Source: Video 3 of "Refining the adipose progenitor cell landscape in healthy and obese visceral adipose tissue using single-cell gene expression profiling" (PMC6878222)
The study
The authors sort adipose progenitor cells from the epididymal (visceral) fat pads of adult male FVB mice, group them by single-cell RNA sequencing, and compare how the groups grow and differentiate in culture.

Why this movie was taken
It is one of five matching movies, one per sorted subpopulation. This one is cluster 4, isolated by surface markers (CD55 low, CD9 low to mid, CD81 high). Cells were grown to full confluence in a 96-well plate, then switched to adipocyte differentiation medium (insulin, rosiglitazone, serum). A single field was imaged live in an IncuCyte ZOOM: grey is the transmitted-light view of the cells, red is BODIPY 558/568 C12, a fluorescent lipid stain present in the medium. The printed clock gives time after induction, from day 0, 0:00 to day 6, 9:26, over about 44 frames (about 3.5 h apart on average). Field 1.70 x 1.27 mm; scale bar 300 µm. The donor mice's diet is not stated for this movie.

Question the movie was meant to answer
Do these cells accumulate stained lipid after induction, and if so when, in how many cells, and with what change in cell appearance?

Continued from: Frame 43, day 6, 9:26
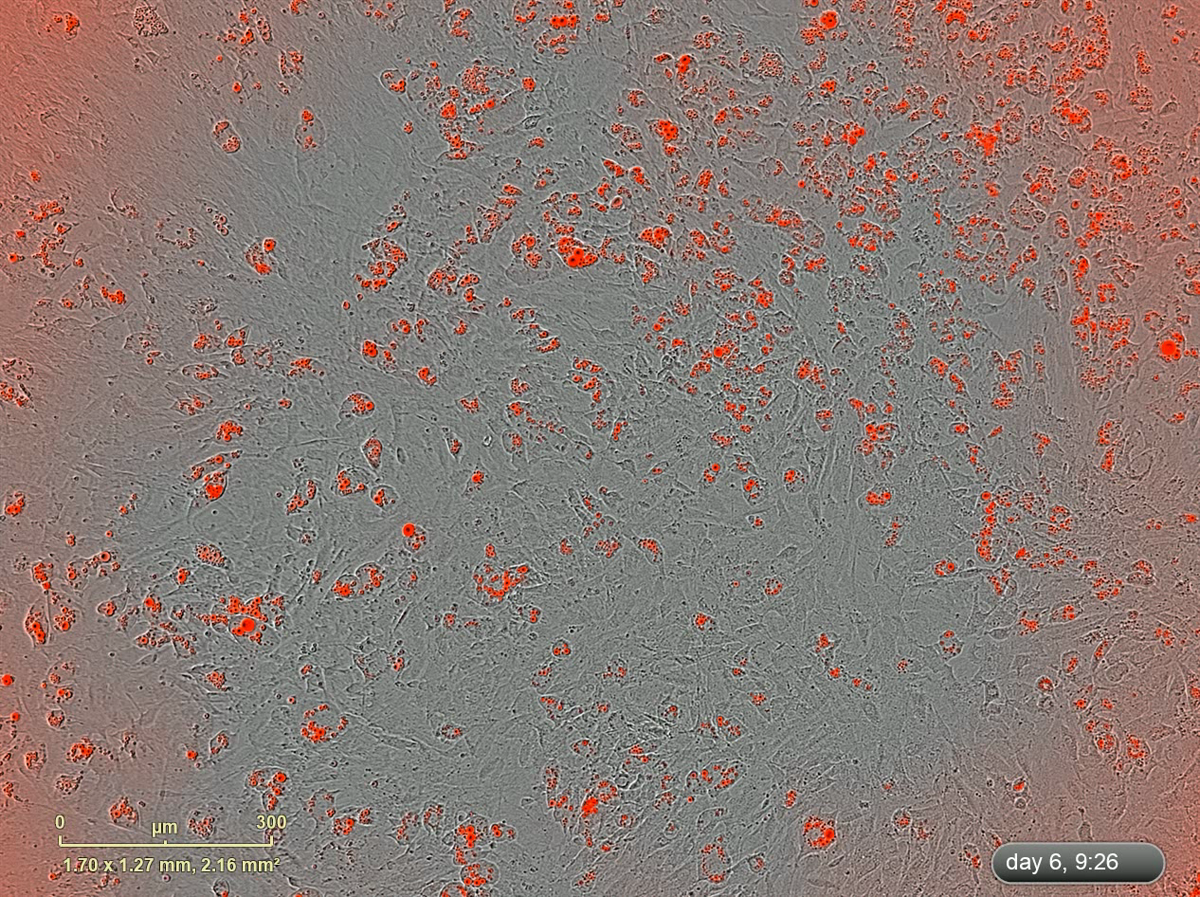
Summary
Confluent adipose progenitors turn into lipid-storing cells after an adipogenic stimulus. In other progenitor cultures, rosiglitazone-bound PPARγ and C/EBPα switch on fatty-acid uptake, triglyceride synthesis and droplet coating, while insulin supports lipogenesis; in preadipocyte lines this switch is all-or-none and precedes lipid [PMC4959269]. BODIPY C12 reports only the storage end of the programme.

Here the cells stayed an aligned, spindle-shaped sheet without clear lipid through day 2, 0:00. The marginal haze that rose near day 1, 2:11 crossed cell borders and has the same shape in the matching wells, so it is dye or background. The first compact intracellular stain appeared near day 2, 9 h, in places on dark granules that had first been unstained. About 50 stained clusters were present by 21 h, about 160 by day 3, 17:26, about 260 by day 4, 17:26 and about 400 by late day 5, after which the number levelled off. The lower central sheet responded last, mainly on day 5. Most cells stayed multilocular and kept moving and changing shape, and unstained spindles remained.

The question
Yes, these cells accumulate stained lipid after induction. The movie answers clearly on whether and when, and partly on how many. Day 0, 0:00 and day 2, 0:00 show essentially no cellular stores. Onset is near day 2, 9 h, and recruitment continues to about day 5, 21 h. Roughly 400 stained clusters are separable at the end, densest at upper right, but without a nuclear marker the total, and so the fraction, is unknown. The fall in stained area on day 6 also occurs in matching wells, so it should not be read as lipid loss. Responders change from flat spindles to compact or rounded multilocular cells.

Against the other four movies, one field each, stain starts later here, but clusters 1 and 5 reach only about 100 stained clusters while cluster 4 approaches cluster 2. The late haze suggests that dyed medium may have reached this well about a day late, which could explain part of the delay. There is no uninduced control.

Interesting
1. Response spreads regionally: the upper right leads, and the lower central sheet follows about two days later and stays sparser. Late filling shows that some of these cells could respond, so timing matters as well as commitment. Local density, paracrine signals or inherited thresholds could set it. The pattern is clear in this field; its cause is not. Clonal barcoding, nuclear tracking and patterned seeding density would separate these.

2. Loaded cells migrate tens of micrometres, and one lower-left cell passes from droplet ring to crescent and back to ring. A rounded loaded cell at the upper edge probably re-spreads. This suggests early storage is compatible with an active cytoskeleton. I am fairly confident of the reshaping, less so of individual tracks at these intervals. Imaging every few minutes with labelled actin and nuclei, with and without actin or microtubule inhibitors, would test it.

3. One right-edge cell replaces a group of large droplets with a sphere of about 20 µm, which persists beside small droplets. Fusion is plausible but was not caught; elsewhere, two large droplets stay pressed together for hours without merging. Confidence is moderate that the sphere is one droplet, low on how it formed. Minute-scale imaging with a droplet-coat marker would decide.

4. Some granular or foamy cells hold little BODIPY, including one at upper left that persists through day 6. They may store lipid made from glucose rather than imported dye, import dye poorly, hold young droplets, or be vacuolated. Confidence is low. Perilipin immunostaining, a neutral-lipid stain, labelled-glucose tracing and a viability dye would distinguish these.

